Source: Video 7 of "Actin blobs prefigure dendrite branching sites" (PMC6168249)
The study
The authors image F-actin live in the dendrites of class IV dendritic arborization neurons, in the body wall of intact Drosophila larvae. They follow its distribution over time alongside changes in dendrite shape, and test the effect of altering actin and actin regulators.

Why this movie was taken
It is one of a set of close-ups of small dendrite regions in control neurons, with no mutation or knockdown. ppk-GAL4 drives the F-actin probe LifeAct (green); the membrane marker CD4-tdTomato under the ppk promoter labels the dendrite (magenta). Larvae were early third instar (about 72 h after egg laying), alive under a coverslip, filmed by confocal microscopy. The first frame shows green only and the last shows both channels, so the sequence probably plays first as LifeAct alone and then merged, with the clock restarting (inferred). The printed clock runs from 0.00 to 8.09 min; frames appear to be roughly 19 s apart. A scale bar is drawn but its length is not given.

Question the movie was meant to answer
How does F-actin signal in the dendrite change over time, and does it bear any relation in place or time to changes in dendrite shape?

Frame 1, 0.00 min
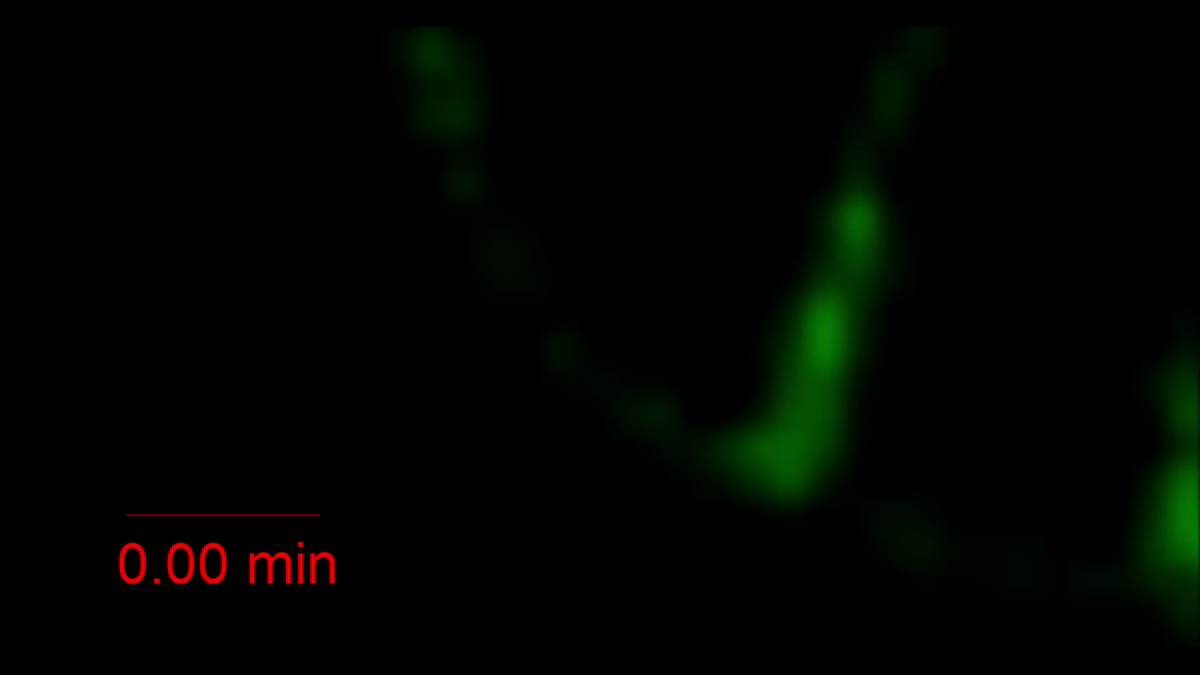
Class IV dendritic arborization neurons are nociceptive sensory cells whose highly branched dendrites spread beneath the larval epidermis. In the third instar the arbor is still being remodelled, as fine terminal branches extend, retract and sprout while the main branches stay comparatively stable. Microtubules support the larger branches. Actin filaments, which turn over in seconds to minutes through nucleation, elongation and severing, are thought to drive the shape changes. LifeAct binds these filaments reversibly, so its signal reports where F-actin is concentrated. In other imaging of these neurons, patches of F-actin mark sites of new branches, and some are preformed pools that move in both directions inside the dendrite (PMC12516318). The movie asks whether such concentrations move or turn over, and whether they precede or accompany new branches.

At the start, F-actin is already strongly uneven along this stretch of arbor. It fills a wedge where one process meets a fainter, curving one, probably a branch point, and continues up the first process with two denser patches. The curving process carries only faint, broken patches, and a second strong accumulation lies on a neighbouring part of the arbor. The wedge could be a local actin assembly site, perhaps priming a branch, or simply a wider piece of dendrite holding more probe. LifeAct alone cannot separate these, and one time point cannot show whether the pool is stable or in transit.

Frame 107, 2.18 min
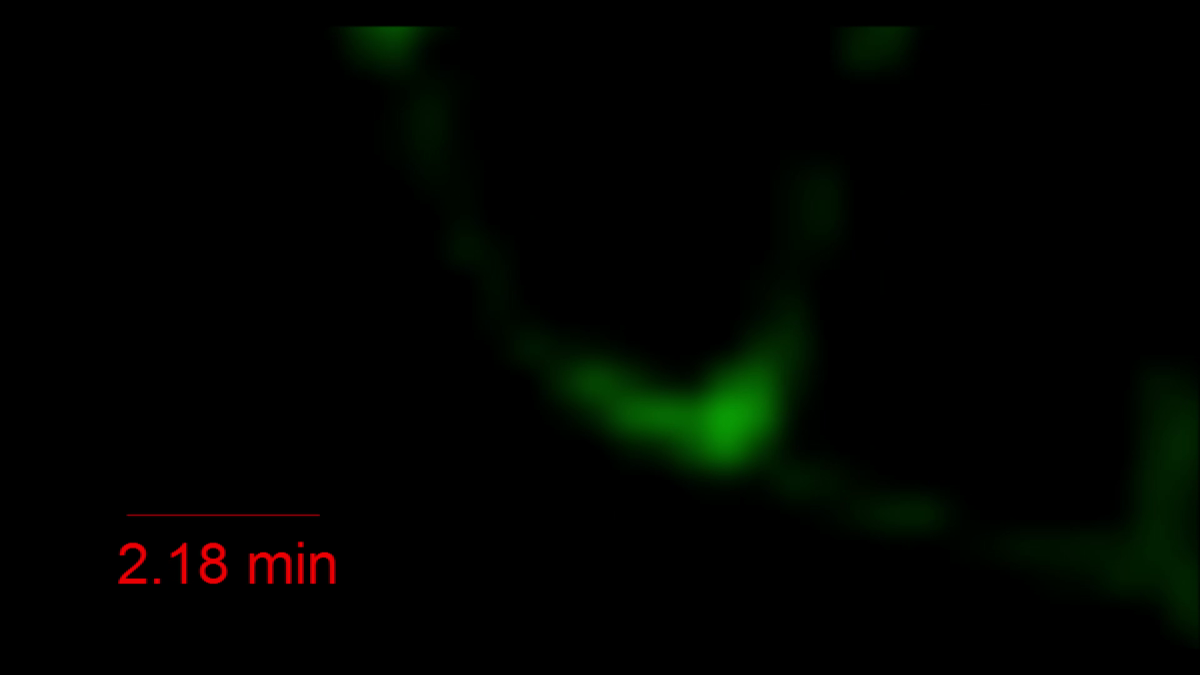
The F-actin pool relocates through the branch point while the processes around it appear to persist. The pool first withdraws from its foot at the junction, becoming a rod in the upright process by 0.62 min. Its far end then shortens toward the junction, most clearly after 1.25 min, and by 2.18 min dense F-actin fills the junction and extends into the curving process, which held only faint patches before. Faint LifeAct still marks the vacated upright process, so wholesale retraction is unlikely, though membrane is not shown.

This weakens the earlier suggestion that the wedge was merely a wider piece of dendrite. Filaments are probably disassembling at the trailing side and assembling ahead, so the pool advances as a zone of turnover; bodily transport of filaments, or separate loss and new assembly, could look the same. The neighbouring accumulation also dims. No new branch is visible here.

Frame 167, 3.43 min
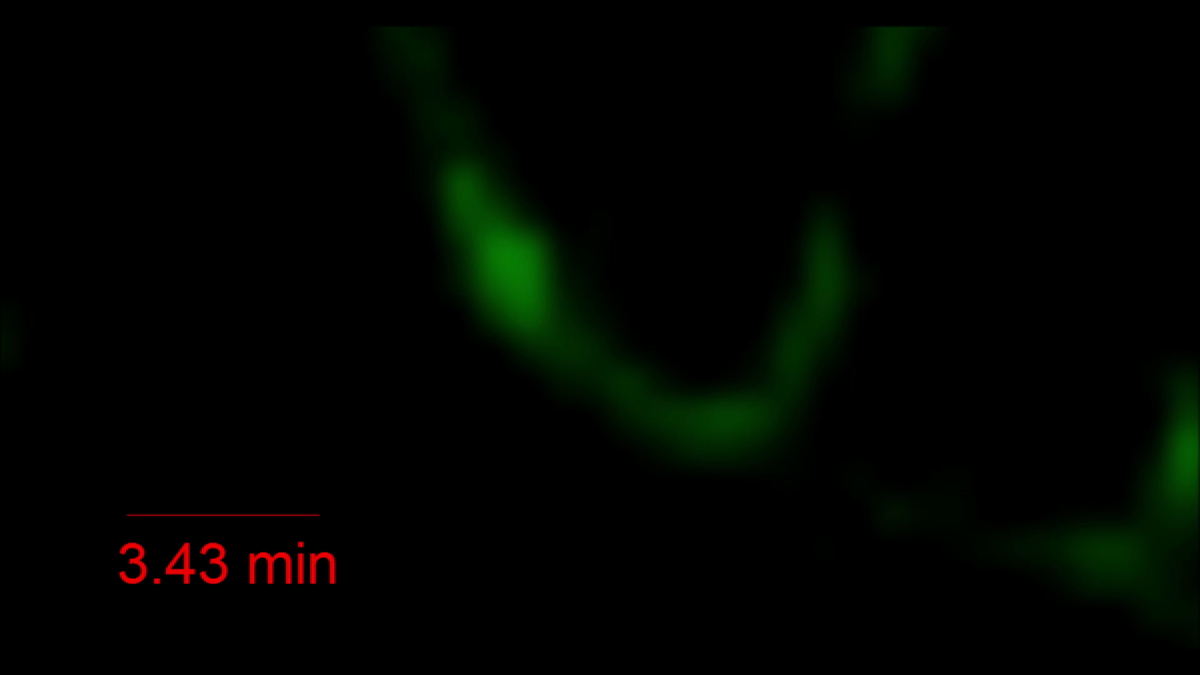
F-actin is redistributed again. The junction pool first completes its shift: its dense core, at the foot of the upright process at 1.87 min, lies just inside the curving process by 2.49 and 2.81 min, while the weaker tongue ahead of it draws in. The pool then dims quickly, losing about half its peak by 3.12 min, probably as filaments disassemble. By 3.43 min weaker F-actin bridges the junction and has returned to the upright process.

A separate patch appears farther along the curving process by 2.49 min, while the junction is still dense and only faint LifeAct lies between them. It may have come from the accumulation seen farther up this process at 2.18 min, which would mean movement toward the junction, opposite to the first pool. It shifts slightly that way and then mainly strengthens, suggesting local assembly or capture of arriving filaments.

These opposite changes argue against bleaching or focus drift alone. One advancing turnover zone is too simple an account: several pools seem to form, move and dissolve over one to a few minutes. No new branch is visible.

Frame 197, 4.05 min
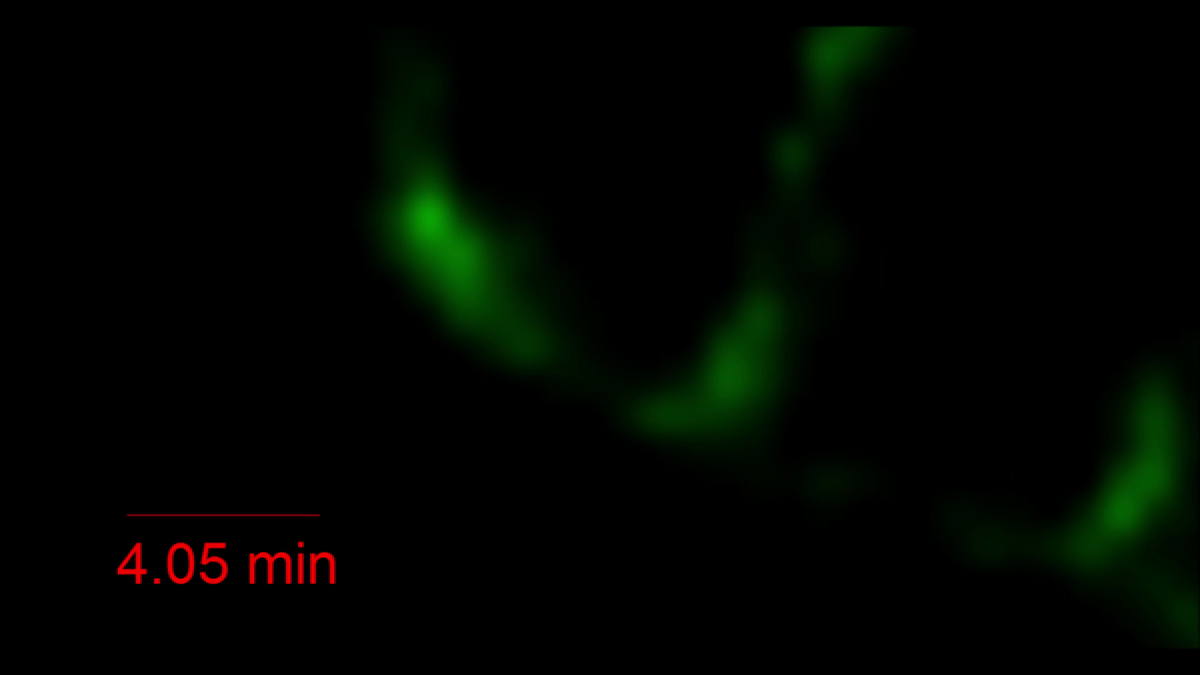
The F-actin joining the curving process to the junction breaks up again into two denser pools. At 3.74 min LifeAct still runs continuously between them, with small clumps along it. By 4.05 min the stretch between is nearly empty, while the patch in the curving process has brightened, most strongly at its end away from the junction. In the upright process, F-actin thins in the upper part and concentrates near its foot, while separate patches brighten farther up.

The whole arbor shifts together, probably through larval movement, so only changes relative to the junction count as actin movement. Loss between the pools alongside gain within them fits local disassembly and assembly; filaments gathering into clusters, perhaps by crosslinking or myosin pulling, would look similar. The patch, persisting since 2.49 min, shows that some pools outlast the roughly one minute suggested earlier. No new branch emerges, so these fluctuations need not produce an immediate shape change.

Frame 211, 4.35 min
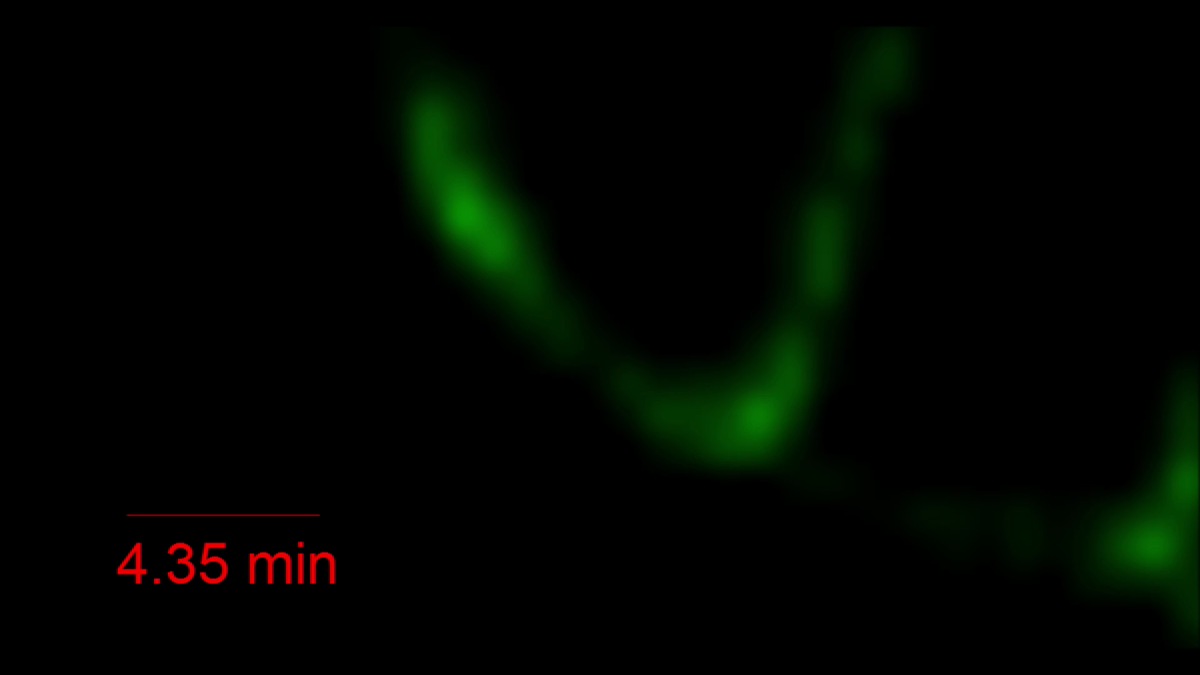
F-actin refills the lower upright process within a single frame interval, undoing the separation seen at 4.05 min. An elongated patch now occupies the stretch that was nearly empty, and weaker LifeAct links it both to the pool at the junction and to the F-actin farther up. The patch may be new assembly, or a clump from higher up that moved toward the junction; one interval cannot separate these.

In the curving process, the patch persists, but its brightest part now lies mid-patch and LifeAct has strengthened toward the far end. The gap between it and the junction narrows as F-actin reaches out from the junction side, though a faint break remains.

The arbor shifted again, so a focus change could contribute to these gains. Still, the same positions alternate between filled and empty, which suggests filaments repeatedly rebuild within a persisting dendrite. No new branch is visible.

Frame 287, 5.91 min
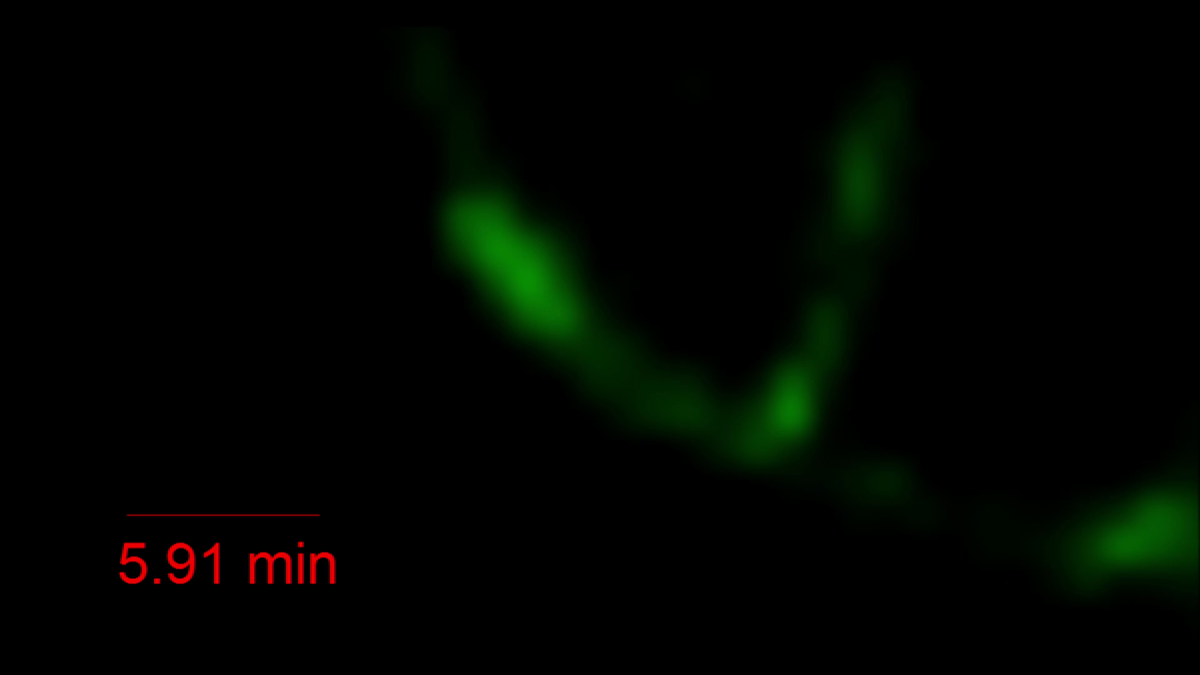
The patch in the curving process reverses direction, with a cycle of spreading and condensing. Its densest part is farthest from the junction at 4.67 min; it then weakens by 4.97 min, when a small separate clump lies in the gap toward the junction. By 5.28 min F-actin runs continuously across that gap, and by 5.59 min the densest part has moved roughly a scale-bar length closer to the junction. By 5.91 min the patch shortens and brightens, with its densest part drawn back a little and weaker LifeAct left on the junction side. Assembly, or capture of the intervening clump, could carry it forward; disassembly at that end plus filament bundling or contraction could condense it. Back-and-forth travel of F-actin pools is known in these dendrites (PMC12516318).

The junction pool stays dense until 5.28 min, then dwindles to a spot at the foot of the upright process, where F-actin also breaks into separate patches. The upper end of LifeAct in this process, until now beyond the field, comes into view by 5.59 min. Its tip may be retracting, or only losing filaments or focus; membrane is needed to tell.

Faint, shifting clumps also mark the link to the neighbouring accumulation. This link was already visible at 4.35 min, so it is not evidence of a new branch.

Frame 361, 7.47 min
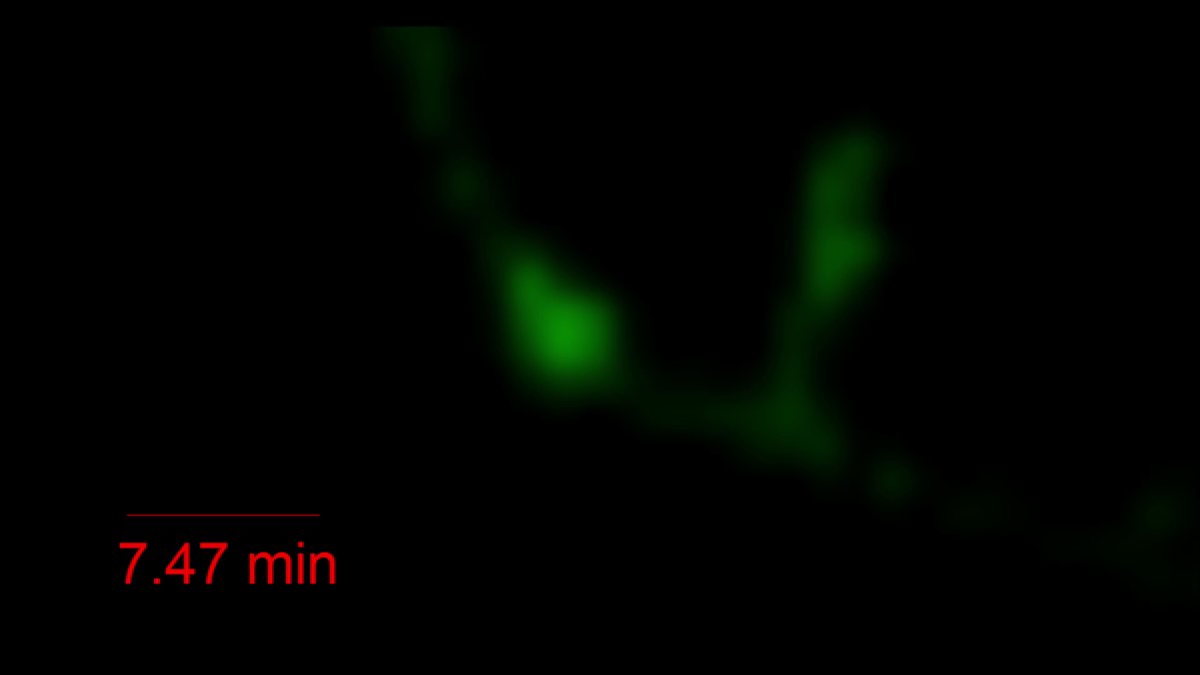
The persistent F-actin patch in the curving process reverses twice, drawing away from the junction and then shifting back toward it, against a parent process that seems to stay in place. From 5.91 to 6.53 min it condenses to a compact, bright spot about half a scale-bar length farther from the junction, and the stretch it leaves is nearly empty. It lengthens toward the junction at 6.84 min, its densest part follows by 7.15 min, and by 7.47 min it has rounded up closer to the junction. Assembly at the leading side with disassembly behind, or contraction of a stretched filament network, could each produce this stretch-and-condense step.

The patch now bulges beyond the process on either side of it, which could be a local swelling or only blur around a dense pool; the membrane marker is needed to tell.

The junction pool spreads into both flanking processes at 6.53 min, compacts, then fades. In the upright process the end of LifeAct draws closer to the junction until 6.53 min and then roughly holds, while F-actin rebuilds along the rest. The process may have shortened, or lost filaments near its tip. The neighbouring accumulation nearly disappears by 7.47 min, through disassembly or loss of focus. No new branch is visible.

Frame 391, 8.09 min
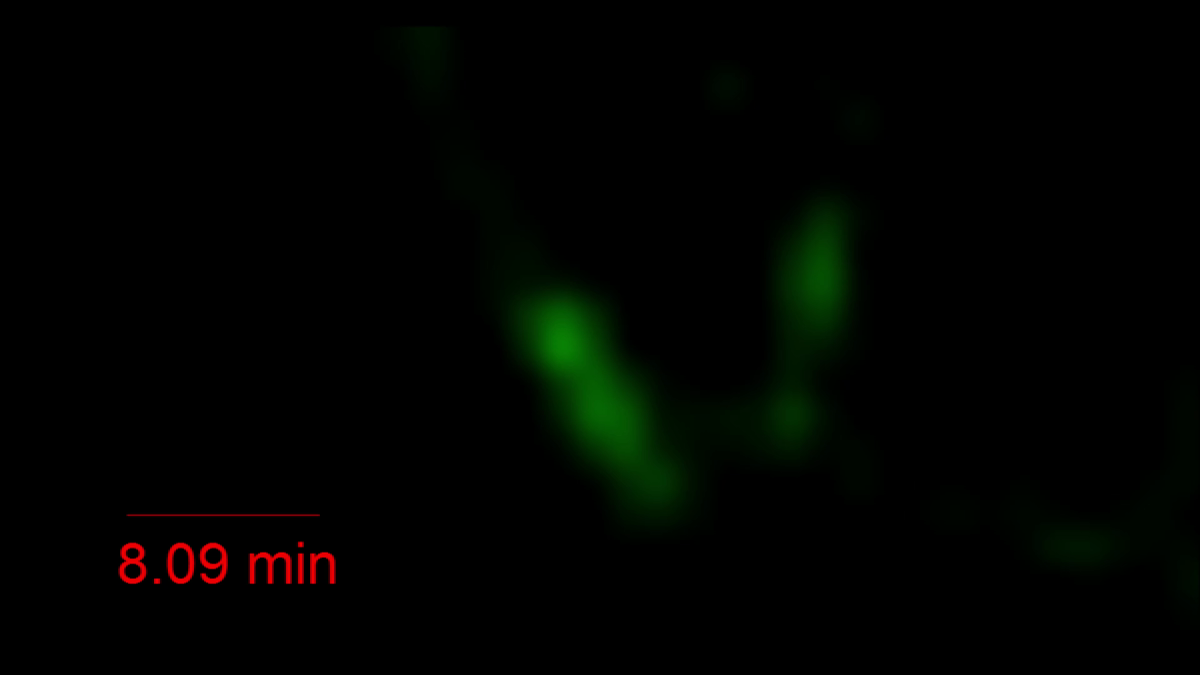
F-actin in the persistent patch now extends off the course of the curving process, the first good evidence of a new branch in this sequence. The rounded pool stretches into a rod by 7.78 min. By 8.09 min its brightest part lies close to where the pool stood, while the rod's fainter end has advanced past the bend where the process turns toward the junction. A weak LifeAct link still runs from the rod's side to the junction, so this is not simply the old process bending.

The bulge at 7.47 min therefore now looks less like blur and more like an incipient outgrowth. The F-actin pool arrived and condensed before the extension, consistent with it priming the site; polymerization is probably pushing the membrane outward, but filaments filling an existing thin branch would look similar. CD4-tdTomato must decide.

Meanwhile F-actin in the upright process shortens and separates from a spot at its foot.

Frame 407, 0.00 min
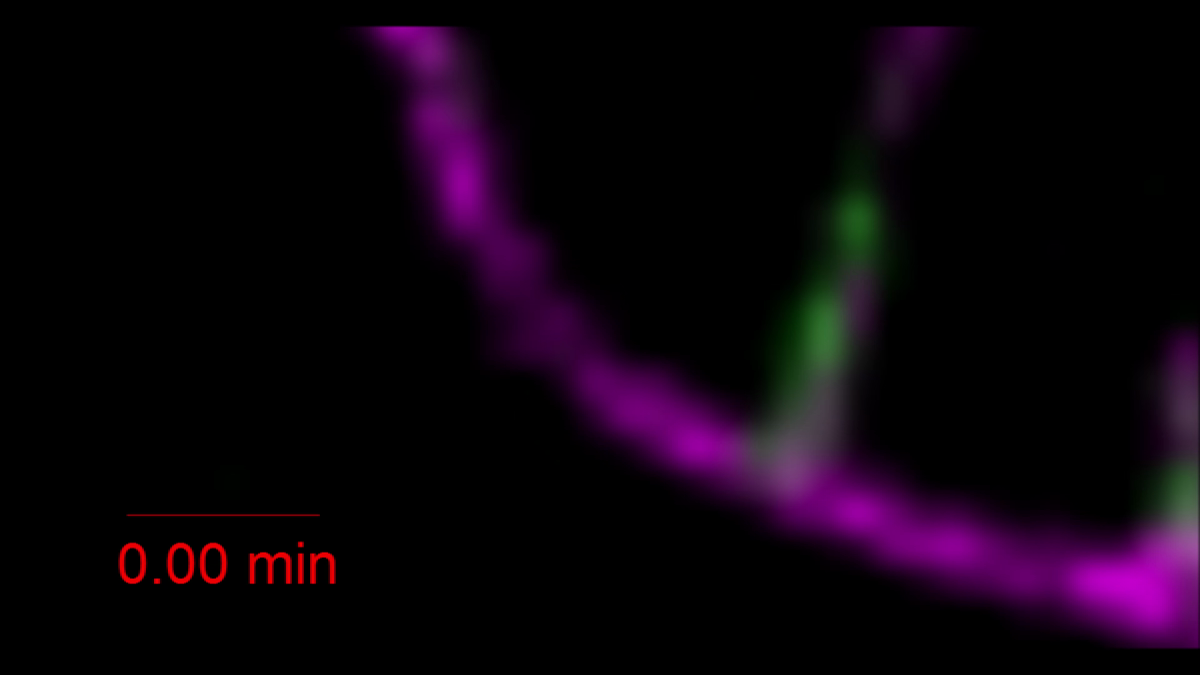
The F-actin pools are enriched in side branches of a continuous dendrite as the sequence restarts with CD4-tdTomato added. This is a replay, so the change from 8.09 min is not biological. The membrane runs unbroken along the curving process, through the junction and on to the neighbouring accumulation, which lies at the base of a second side branch. The curving process is the thicker parent dendrite, and only its F-actin is sparse; the upright process is the thinner first side branch.

Because membrane is strong where LifeAct is weak, the starting wedge is local F-actin enrichment, not simply more dendrite. Probably, microtubules support the parent while actin turns over at branch bases. LifeAct lies slightly beside the membrane, perhaps through movement between channels.

No branch is resolved where the rod later extends, only a faint shoulder on the parent's outer side. An outgrowth arising during filming becomes more likely, but later membrane frames must show when it forms.

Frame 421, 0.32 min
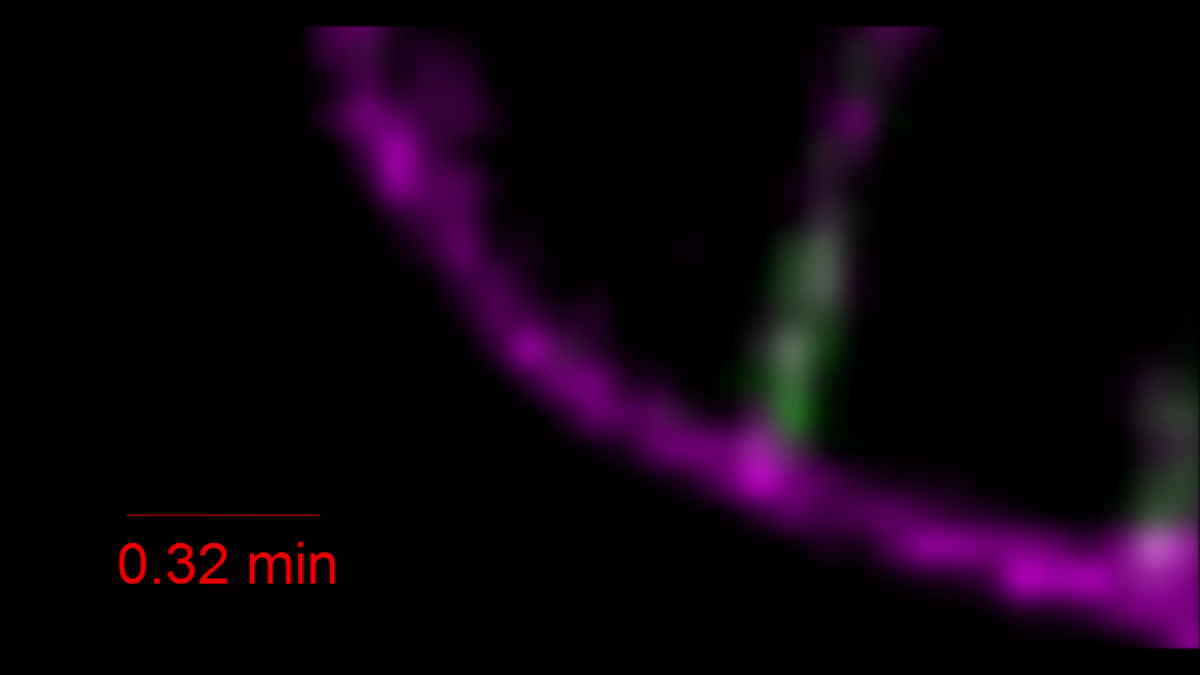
F-actin draws away from the foot of the side branch while the branch itself stays intact, which CD4-tdTomato now confirms. LifeAct leaves the membrane-rich junction, and the separate patches of 0.00 min become a nearly continuous rod just above it, with its upper limit closer to the junction than before. Membrane remains at the foot and continues past the rod up the branch, so the filaments rearranged inside an existing branch without it visibly shortening. Disassembly at both ends with assembly between the patches could produce this, as could filaments being gathered together. The second side branch keeps LifeAct near its base, whereas the parent stays nearly free of it.

The parent bends and shifts, probably with larval movement. The faint outer shoulder noted at 0.00 min is no longer distinct, so it probably was not an early branch. Weak membrane bumps now lie on the inner side, but they lack clear LifeAct and may be motion blur. No new branch is established.

